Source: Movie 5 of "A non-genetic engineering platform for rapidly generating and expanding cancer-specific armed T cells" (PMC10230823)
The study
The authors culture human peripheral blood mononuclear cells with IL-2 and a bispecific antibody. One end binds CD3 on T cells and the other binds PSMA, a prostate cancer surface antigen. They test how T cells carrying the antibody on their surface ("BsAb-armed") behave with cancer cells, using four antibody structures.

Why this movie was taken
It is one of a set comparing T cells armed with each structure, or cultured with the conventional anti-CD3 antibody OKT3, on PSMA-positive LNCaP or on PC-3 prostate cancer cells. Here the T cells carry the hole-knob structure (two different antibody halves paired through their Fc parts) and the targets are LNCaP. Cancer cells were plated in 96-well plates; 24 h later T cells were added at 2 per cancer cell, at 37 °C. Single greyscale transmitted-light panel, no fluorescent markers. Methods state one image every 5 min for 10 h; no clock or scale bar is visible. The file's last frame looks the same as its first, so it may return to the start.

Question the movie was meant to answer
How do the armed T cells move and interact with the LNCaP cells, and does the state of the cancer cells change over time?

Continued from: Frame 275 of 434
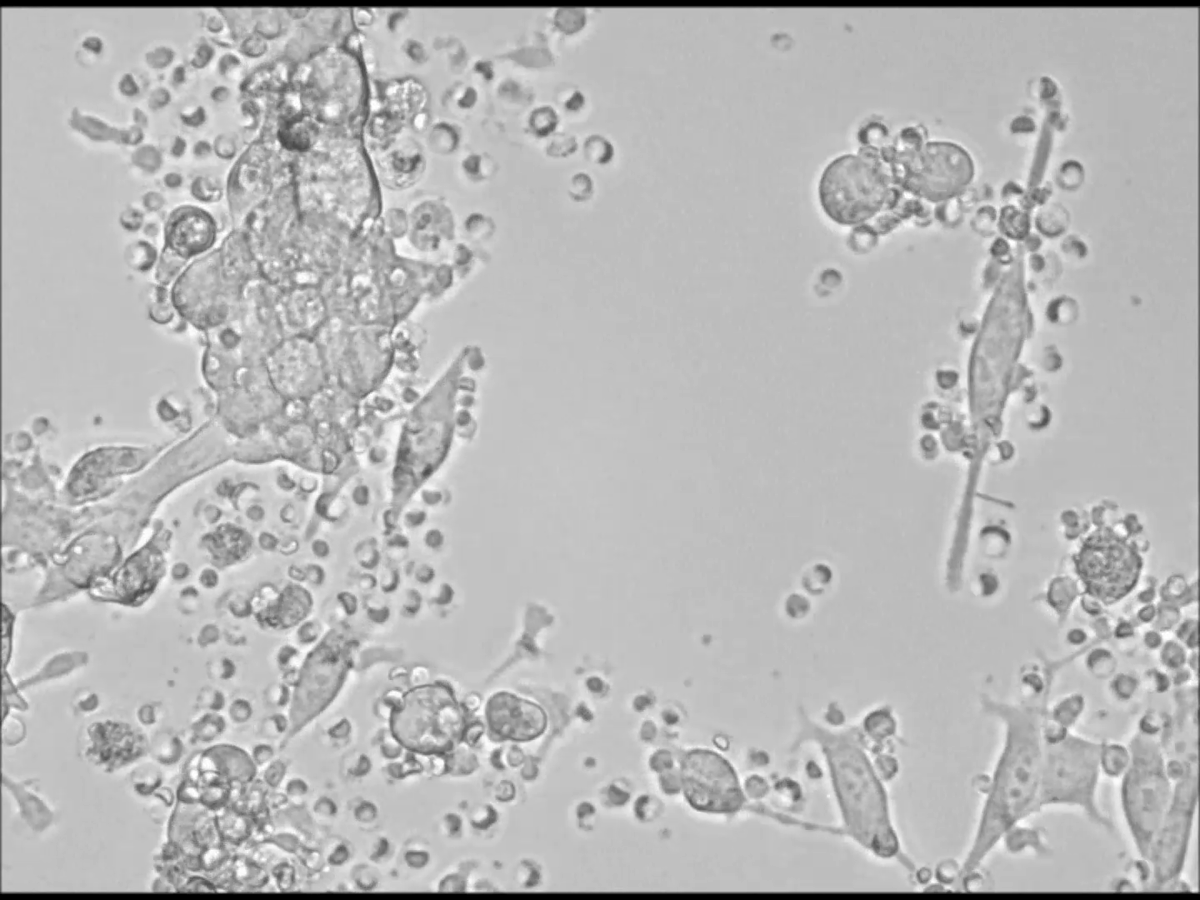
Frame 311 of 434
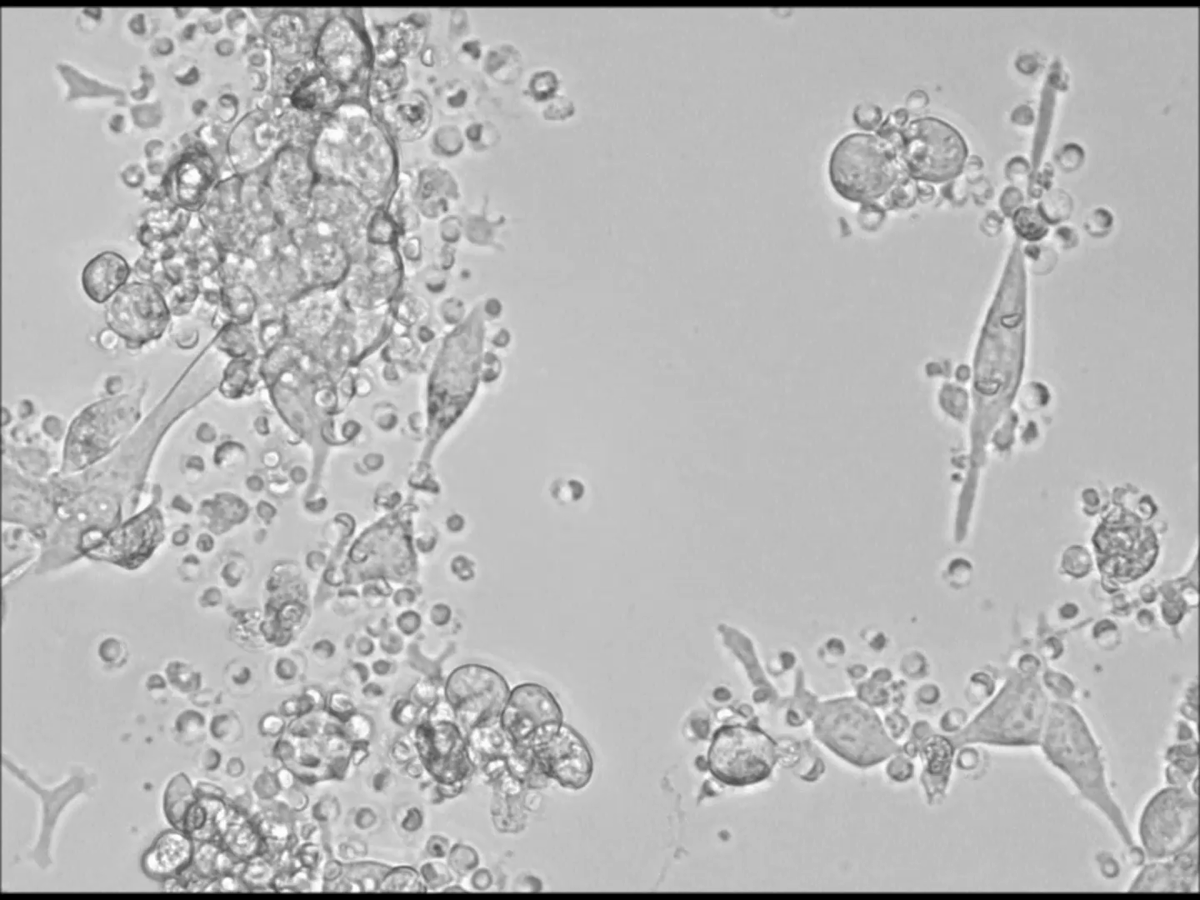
The armed T cells' attack has left the strand coming apart, and loose dead material is being carried between sites. Pale, smooth swellings rise in the upper strand, fitting ballooning. The sheet breaks into rounded lobes, while its lower arm thins to a narrow neck. A clump of rounded cells and lymphocytes appears from outside the strand's outer margin and lodges there; another, with several balloons, arrives abruptly beside the central pair's smaller corpse. Such jumps suggest drifting aggregates, so these clumps are not evidence of killing at those sites. The larger corpse passes through a thin-walled balloon stage and loses its clear outline.

In the lower network, the cell with a long process withdraws it and becomes a dark, lumpy ball, probably a new cytotoxic target, while its neighbour shortens and the broad sheet narrows.

Others resist: a spindle below the strand flattens into a faint, granular patch, moves upward toward the strand and regains a firm triangular outline, so probably it is crawling rather than lysed. The bipolar spindle remains anchored.

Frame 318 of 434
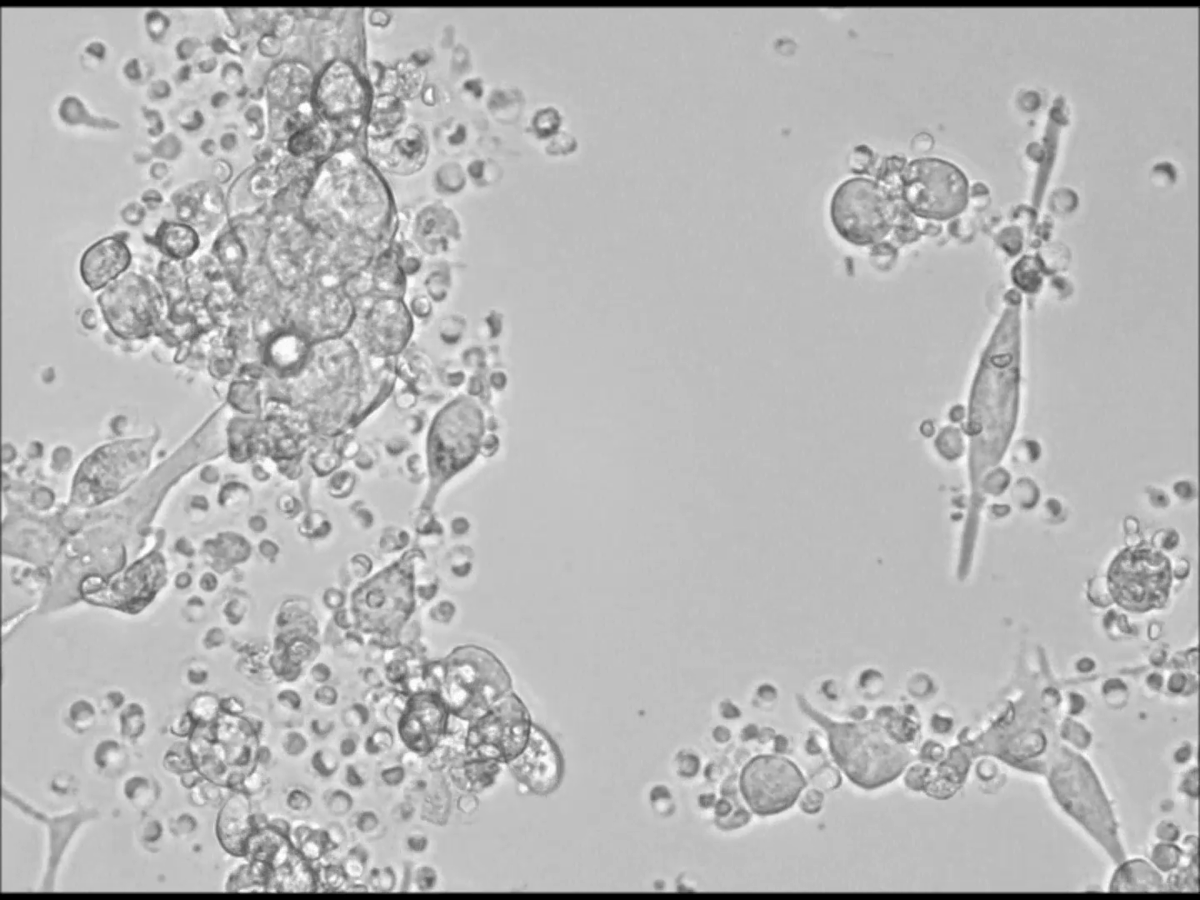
The armed T cells' attack now appears to reach the strand's lower tip, where an anchored cell fails quickly. That cell first keeps its tapered body and trailing process, then within a few frames its body pulls up against the strand and breaks into a granular, blebbed mass, leaving only a thin stalk and foot on the substrate. Probably cortical contraction outpaces release of the last adhesions. A rounded, highly refractile body also appears at the strand's lower margin and shifts inward over it. It could be a detached cell or a fluid-filled balloon.

The spindle beside the strand withdraws its upper end and becomes a teardrop held by one process. This is contraction, not proof of death.

In the lower network, the dark, lumpy ball becomes smooth, paler and even. That fits swelling after injury, but it makes my cytotoxic reading less certain, since mitotic rounding remains possible. Its angular neighbour narrows beneath lymphocytes.

The lymphocyte-ringed corpse slides away from the balloon cluster, supporting passive drift, while the bipolar spindle and the triangular cell stay anchored.

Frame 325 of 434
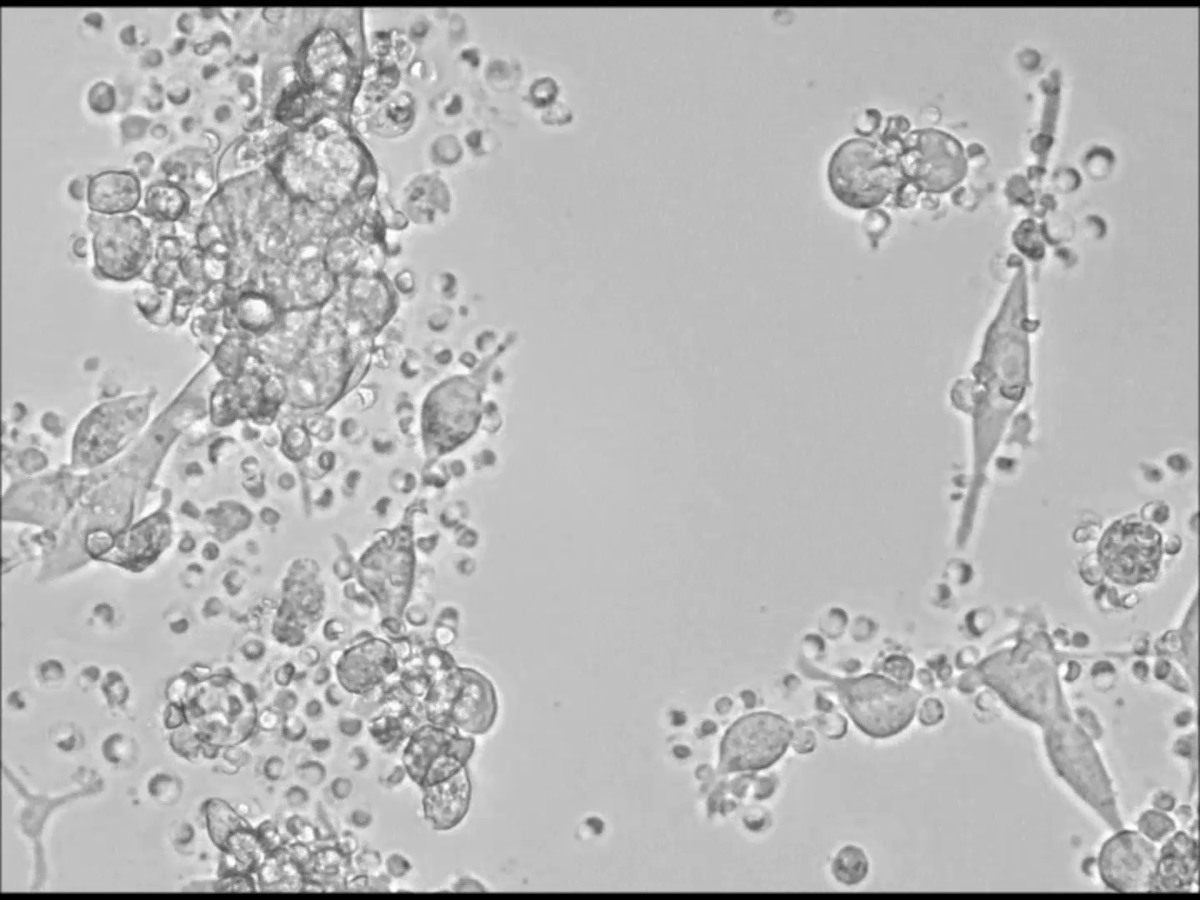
The LNCaP cells are not all committed to die once they contract: several regain shape here despite nearby armed lymphocytes. In the lower network, the smooth, pale ball pulls out into a lens with a tapered end toward its lymphocyte cluster, without dividing. My reading of it as a new cytotoxic target was therefore too strong. The teardrop cell beside the strand re-extends a thin process from the end it had withdrawn, so that contraction was also reversible. The triangular cell narrows but keeps distinct pointed processes. Re-extension needs actin assembly and new adhesions, so these cells probably retain working cytoskeletons; they may still have sublethal damage, as the teardrop cell below the central target did before it collapsed.

The strand's lower-tip cell, by contrast, remains a blebbed mass, leaving its thin stalk behind, which supports death there. The balloon cluster rearranges and lengthens downward, as expected of loosely attached remains. The twin balloons and bipolar spindle show little change beyond a field shift.

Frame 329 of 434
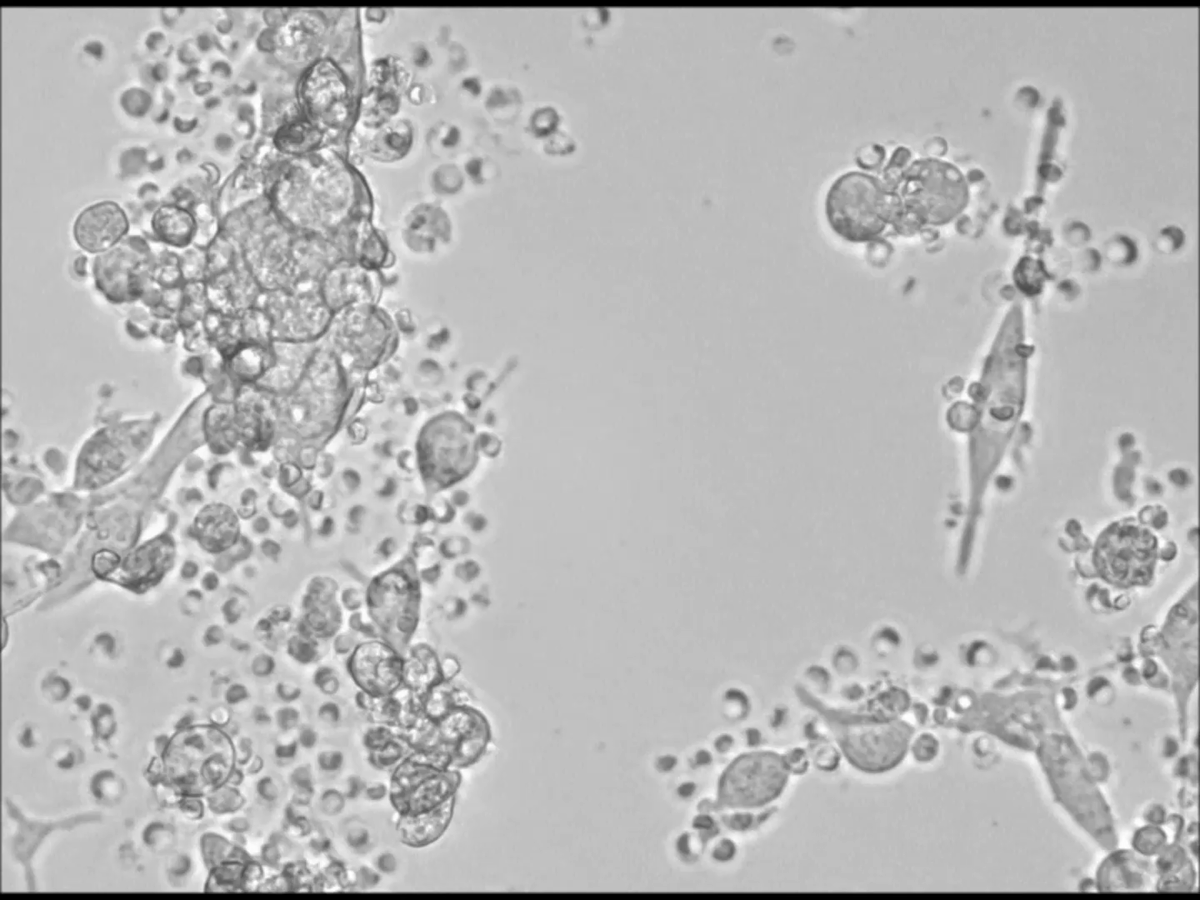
The LNCaP cells remain divided between dead bodies still swelling and living cells that keep changing shape, all within about 5 min here. The lymphocyte-ringed corpse becomes a clearer, thin-walled balloon, fitting continued water entry. The strand's lower-tip cell fuses its many blebs into a few smoother lobes, which suggests progression from blebbing to swelling and supports death there. The strand's own lobes stand out more separately, and a squarish body on its outer side becomes smoother and rounder, probably through further loss of cell-cell adhesion, though altered focus sharpens their borders.

The teardrop cell's body rounds but keeps its thin upper process, and the triangular cell becomes more oval, so their recoveries may not last; neither blebs or becomes a ghost. Nearby, a round, granular body comes to lie over a ragged granular patch, whose edge still shows beneath it. The body probably drifted in, so the patch has not itself rounded. The bipolar spindle and tapered lower-network cell hold their shapes.

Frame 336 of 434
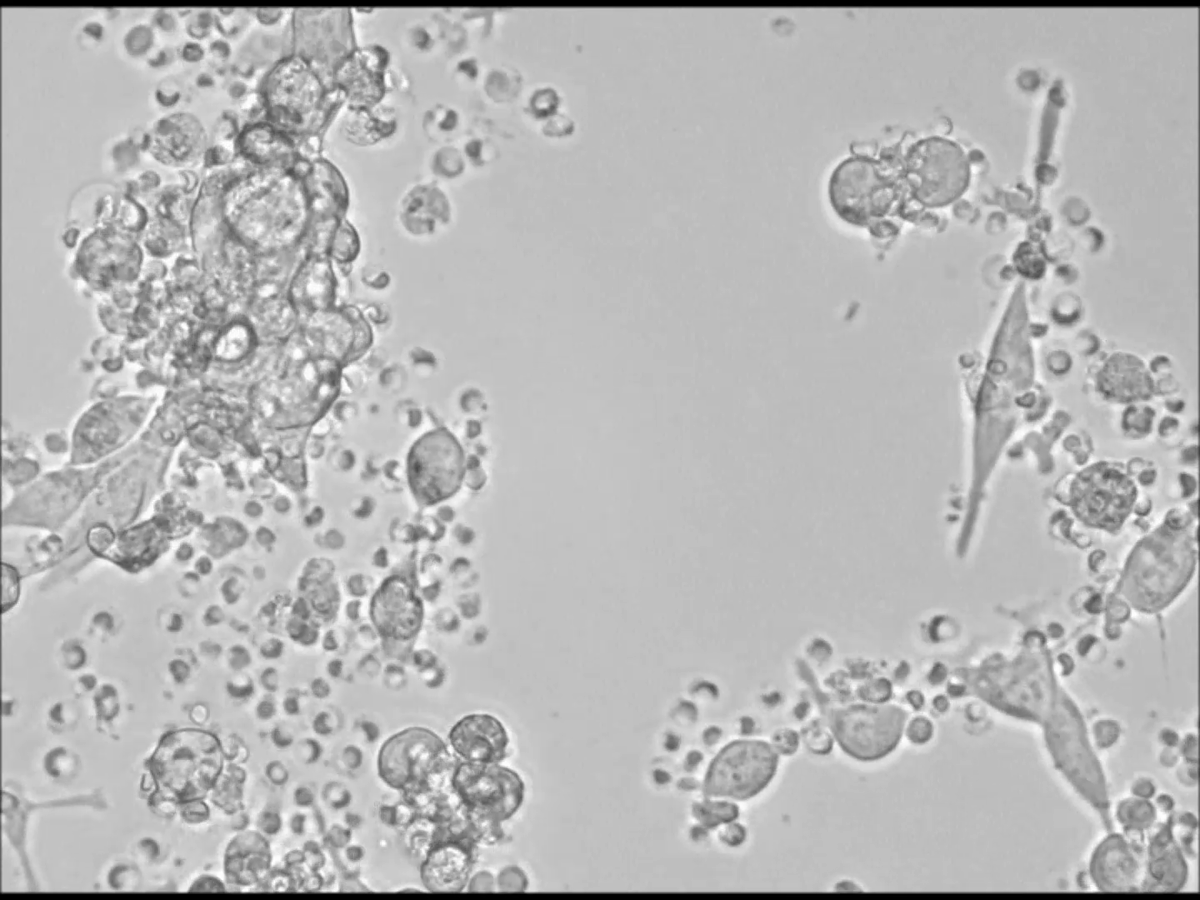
The armed T cells' targets continue to lose adhesion, including cells that had earlier recovered. The teardrop cell keeps its long upper process at first, then loses most of it within about 5 min as its body becomes a plump oval, and the triangular cell tightens around a shorter base. Neither blebs, so this is contraction under probable sublethal stress, not proven death. At the edge of the lower network, a spread cell rounds into a smooth oval trailing a thin retraction fibre, where cortical tension has probably outpaced adhesion.

In the strand, the smooth sphere on the outer side gives way to a faint, thin envelope, fitting ballooning, and the upper junction narrows between rounded cells. The lobed mass near its lower tip becomes ragged and granular, so steady swelling there was too simple a reading.

The balloon cluster moves away from the triangular cell and later rearranges, as loose remains would. A granular clump also arrives beside the right-hand corpse, probably by drift. The bipolar spindle stays anchored. All this takes about 10 min.

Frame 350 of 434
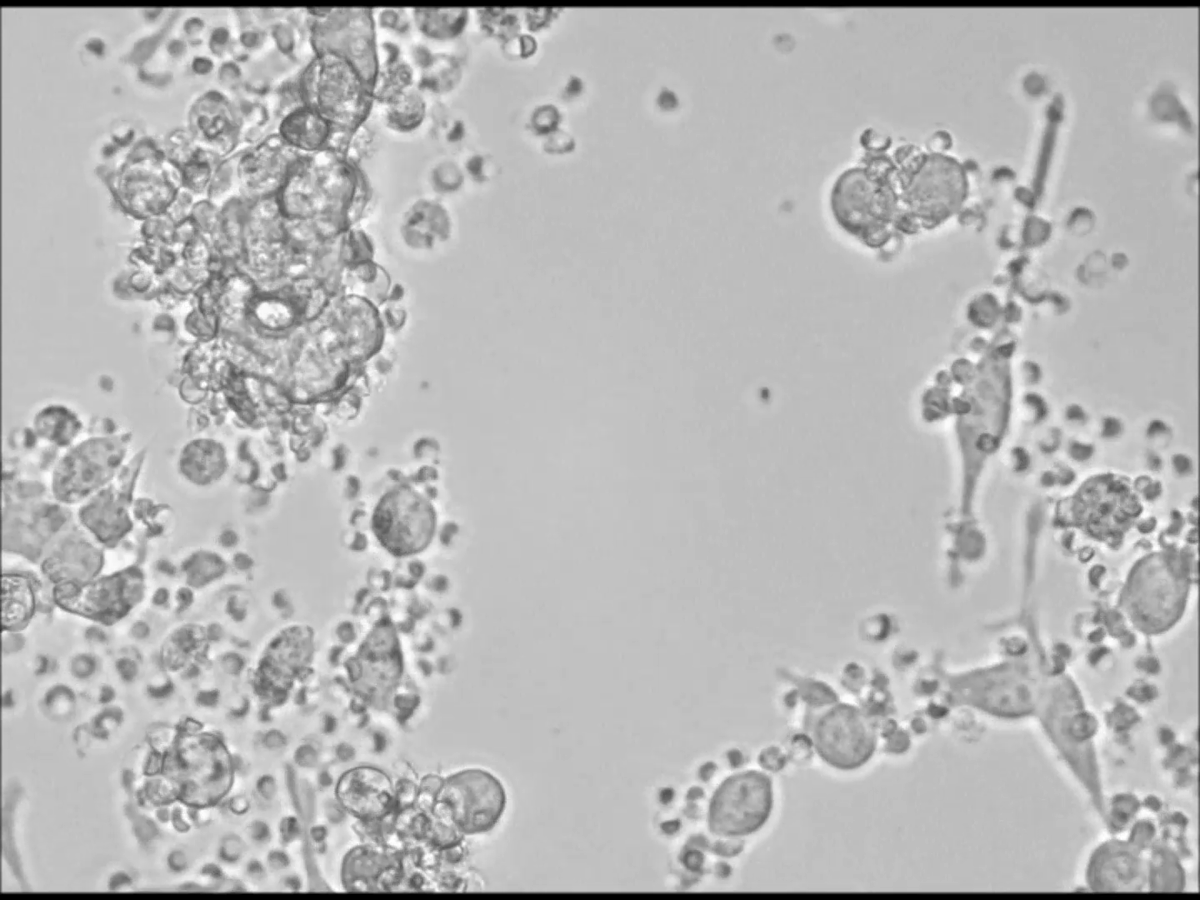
The strand finally tears away from the neighbouring LNCaP sheet, probably because contractile tension now exceeds its remaining adhesion. Its lower tip first loses the stalk and foot that had still held the substrate, and the bridge to the sheet narrows. Then, within about 5 min, the bridge is gone: the strand bunches into a rounded mass on its own side, while the sheet cells shrink back with a pointed remnant facing the gap. Movement in opposite directions over so short a time suggests elastic recoil rather than drift alone.

The bipolar spindle, the longest-lasting survivor, now shortens beneath a growing lymphocyte cluster, with a rounded body at its lower end; this is early contraction, not proven death. The teardrop cell and a lower-network cell become nearly round, whereas the triangular cell regains a pointed base and a junction cell in the lower network gains a long process.

The granular ghost above the right-hand corpse turns ragged and disappears, by disintegration or drift.

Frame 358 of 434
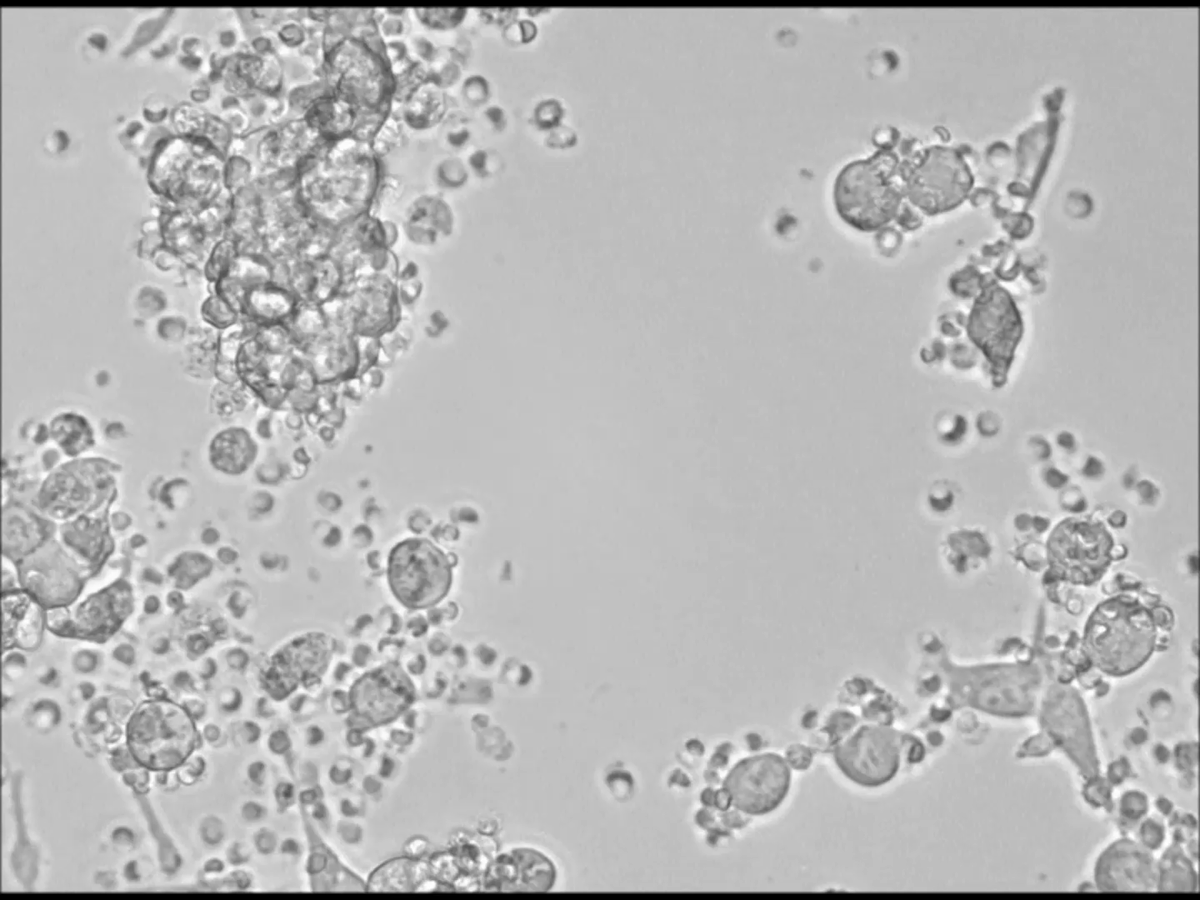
The bipolar spindle, the longest-resisting LNCaP cell, now collapses beneath its armed T cells. Within about 5 min its lower process goes, as the body shortens into a dark, compact lozenge and a small ragged remnant stays near where the process had ended. The long upper process thins but still holds; by the end lymphocytes cover its junction with the body, so whether a link persists cannot be seen. The upper segment stays anchored, with a flap-like body, probably a passing cell, now against it. Cortical contraction probably exceeded adhesion at the lower end and broke that process, so last interval's shortening was the start of this collapse. Membrane failure is not yet visible, so death is likely but unproven.

Survivors elsewhere also round: the triangular cell loses its pointed base, and a lower-network cell retracts its process after briefly keeping it, while the junction cell's new process shortens. A large neighbouring cell becomes rounder with pale, vacuole-like areas. In the detached strand, an outer cell swells and the lobes compact further, partly accentuated by focus.

